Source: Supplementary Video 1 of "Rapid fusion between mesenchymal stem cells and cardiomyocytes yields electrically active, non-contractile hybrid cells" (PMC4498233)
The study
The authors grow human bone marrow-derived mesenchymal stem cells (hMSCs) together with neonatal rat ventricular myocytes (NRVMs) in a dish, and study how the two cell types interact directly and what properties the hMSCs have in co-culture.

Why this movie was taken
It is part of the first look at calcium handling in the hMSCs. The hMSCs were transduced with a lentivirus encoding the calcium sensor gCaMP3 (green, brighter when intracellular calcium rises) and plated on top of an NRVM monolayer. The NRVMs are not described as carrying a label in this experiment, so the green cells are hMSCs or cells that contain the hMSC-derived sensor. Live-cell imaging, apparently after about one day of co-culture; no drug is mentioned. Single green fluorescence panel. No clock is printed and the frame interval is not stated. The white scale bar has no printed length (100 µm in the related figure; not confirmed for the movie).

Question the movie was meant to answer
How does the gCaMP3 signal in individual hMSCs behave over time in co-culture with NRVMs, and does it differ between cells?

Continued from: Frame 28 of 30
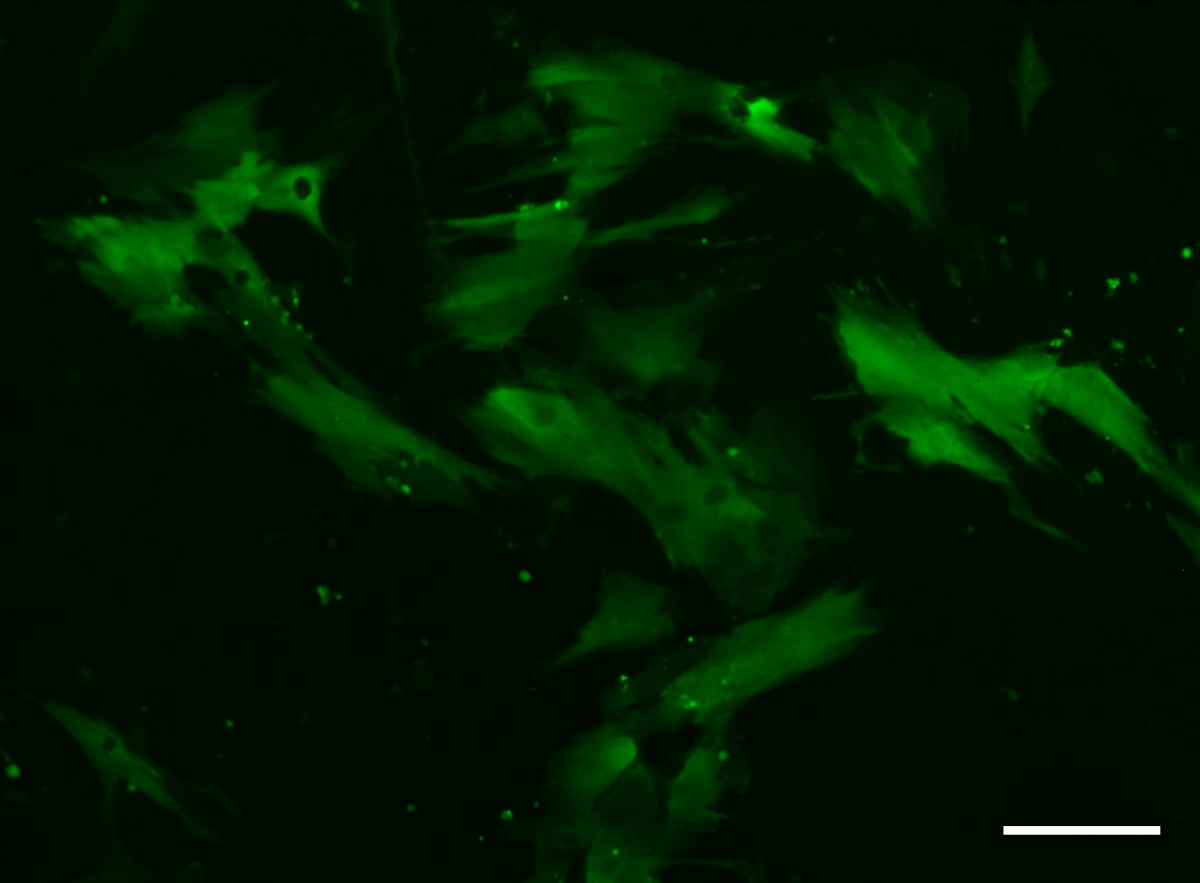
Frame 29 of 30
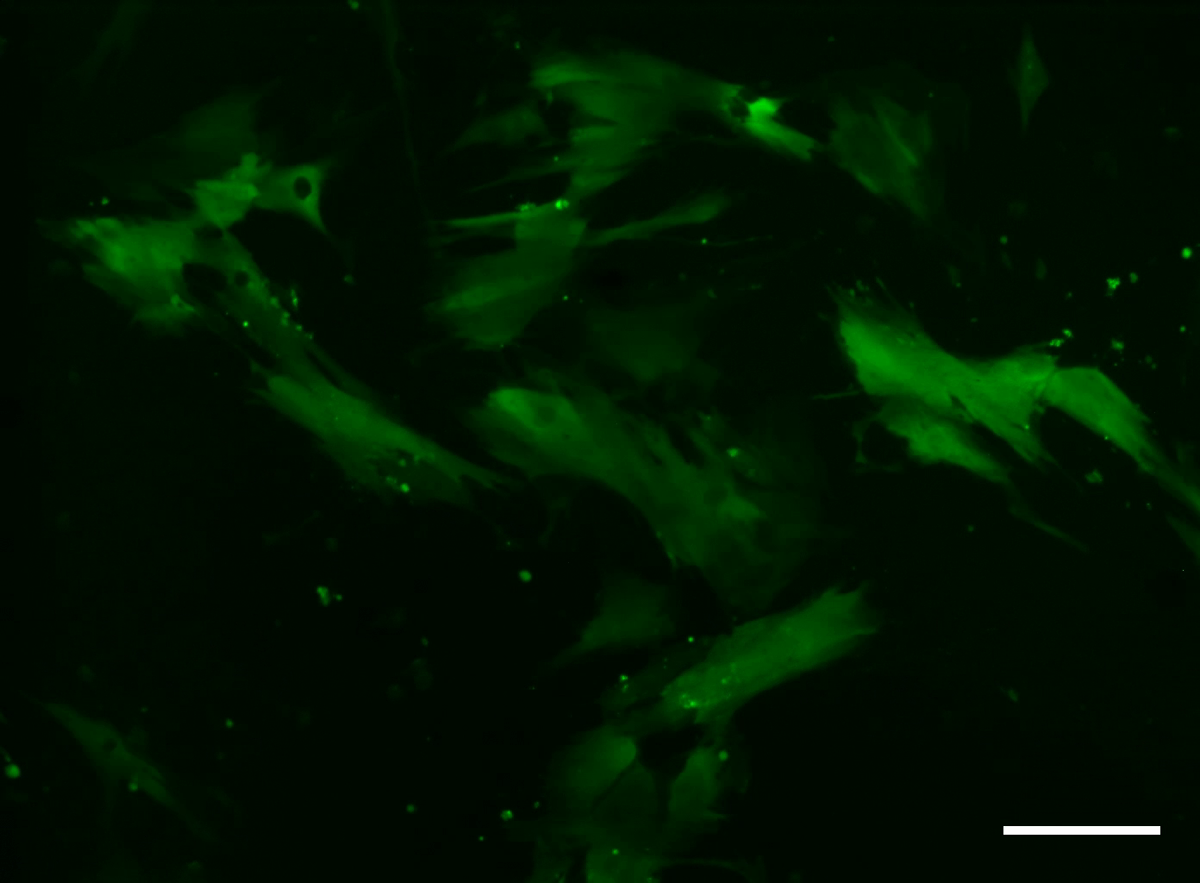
The fourth clearance becomes general: essentially every responder now loses calcium. The faint cell above the central one falls most steeply, without a visible shift, so calcium removal explains its disappearance well. The isolated spindle-shaped cell, the small cell below the central one and the streaked cell also drop clearly. The broad central cell turns down from the crest it reached a frame later than the fastest cells. Its far nucleus nearly merges with the cytoplasm, while the opposite end stays brighter around a still-visible nucleus; local differences in removal, sensor amount or thickness, or two overlapping cells, could cause that.

The large clustered cells and the cytoplasm beside the dark gap of the fan-shaped group lose only a small fraction of their signal and remain about three times their starting level. They began this beat from a raised level, so slow removal again leaves calcium or bound sensor behind.

The bright elongated and diamond-shaped cells hold nearly steady, so the response split lasts through this fourth decline.

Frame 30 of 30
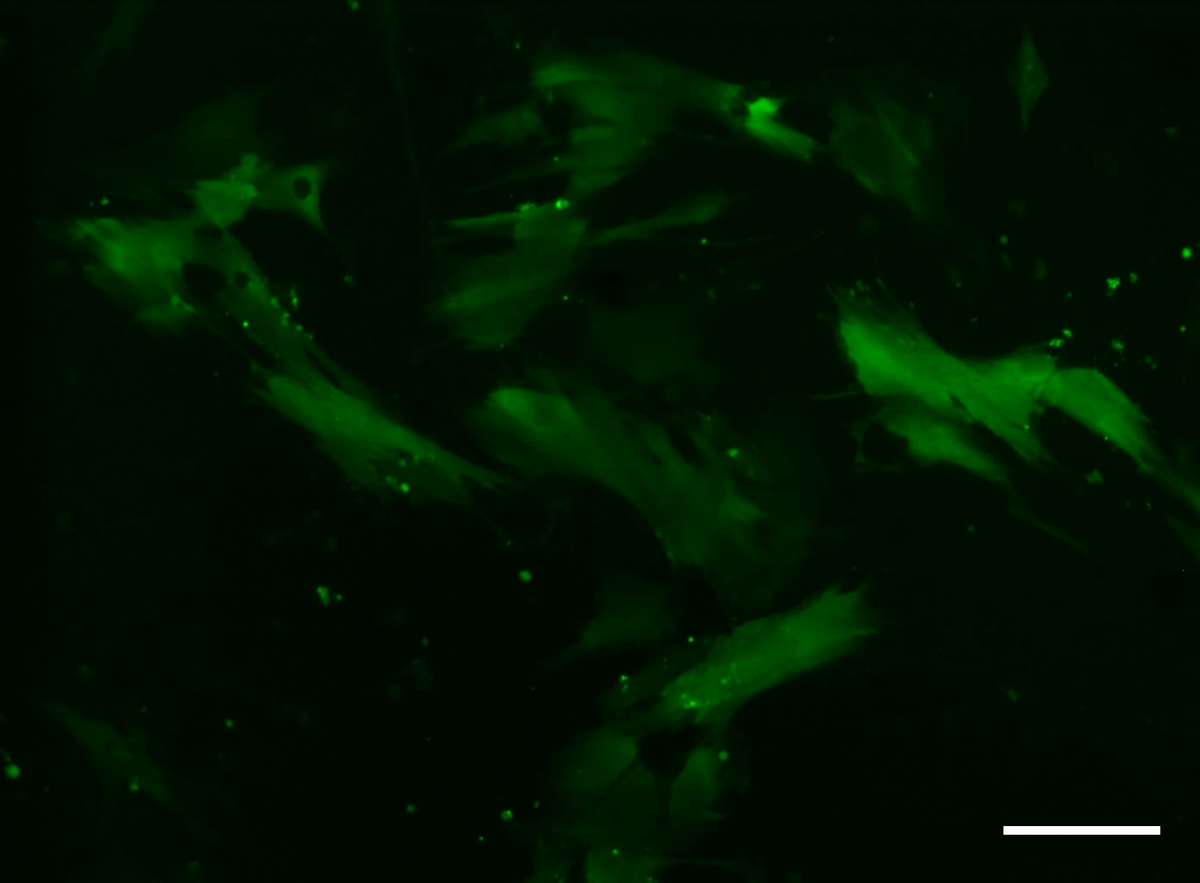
The fast responders carry their fourth clearance to nearly the stage they reached three frames after each earlier rise, while the slow ones remain far above rest. The faint cell above the central one almost vanishes in place, which favours calcium removal over displacement, and the isolated spindle-shaped cell sinks towards background. The broad central cell dims further but is still about twice its starting signal. The large clustered cells stand at more than two and a half times theirs, the highest value for this stage in any cycle. The recording ends before this clearance is complete.

The bright elongated and diamond-shaped cells stay steady. Over four cycles, the sensor-bearing cells thus divide into fast responders that reset, slow responders that build up calcium signal, and cells with little visible change. One small rounded cell fired at only the second beat, and one cell edge flashed between beats. Shared myocyte excitation probably drives the responders, but the movie cannot tell coupled hMSCs from fused cells or myocytes that acquired sensor. Steady cells could be uncoupled hMSCs, though high sensor expression or saturation might hide small transients.

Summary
Human mesenchymal stem cells lie on an unlabelled sheet of rat ventricular myocytes, and gCaMP3 reports cytosolic calcium in the sensor-bearing cells. Many of these cells, including separated ones, raised calcium almost together at frames 5, 13, 20 and 27. Specks, including some where no sensor-bearing cell lay nearby, jumped in the same frames, by roughly 1–3 µm if the bar is 100 µm, so the sheet itself probably contracted with each event. Fast responders, such as the isolated spindle-shaped cell, lost half their rise in about one frame and returned to rest. Slow responders crested a frame later; the large clustered cells needed four frames or more and climbed from beat to beat. The bright elongated cells and the diamond-shaped cell changed little throughout. Shared myocyte excitation, reaching responders by gap junctions or acting on myocytes or fused cells that carry sensor, probably sets the rhythm. GCaMP3 can distort cardiac transients by saturation and slow equilibration (PMC4630588), but the fast cells show that unbinding alone does not explain the slow ones. The frame interval is unknown, so beat rate and decay time in seconds cannot be given.

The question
The movie answers this partly. Individual cells do differ. Fast responders rise at frames 5, 13, 20 and 27 and reset in between. Slow responders rise in the same frames, crest at 6, 14, 21 and 28 and do not reset. The elongated and diamond-shaped cells stay nearly steady. One small rounded cell joined only the second beat, starting at frame 13, peaking at 14 and still declining at 20. The movie does not show whether responders are coupled hMSCs, fusion products or myocytes carrying sensor, because myocytes are unlabelled. In Supplementary Video 2, sensor signal appears to enter a neighbour carrying a different label, so transfer or fusion is plausible in this system, though not shown here. Adipose-derived human MSCs show asynchronous oscillations, about 128 s apart in one example cell (PMC4999807); no such slow oscillation was clearly seen, and the recording may be too short to reveal one.

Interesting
1. The large clustered cells start each beat before clearing the last: their signal just before the four rises was about 1, 1.4, 1.9 and 2.1 times the starting level, while the faint cell above the central one reset each time. Slow removal, large release or a pause before the first beat could cause this. Confidence: high for the build-up, low for its cause. Test: pace at several rates with a fast ratiometric dye.

2. Some places respond differently from beat to beat. A patch in the fan-shaped group rose fivefold and moved through its cell only at the first beat. Below the elongated cell, the rounded end rose strongly at beats 1, 3 and 4 but weakly at beat 2, the only beat when the small cell touching it fired. Intermittent coupling or local store release could explain both. Confidence: high for the events, low for the mechanism. Test: image faster with a calcium-insensitive fluorophore, block gap junctions, and stain for human nuclear antigen, α-actinin and connexin 43.

3. The far edge of the central cell brightened alone at frames 17 and 25, between beats. A spontaneous local store release is the best guess. Confidence: moderate. Test: block IP3 or ryanodine receptors separately during faster imaging.

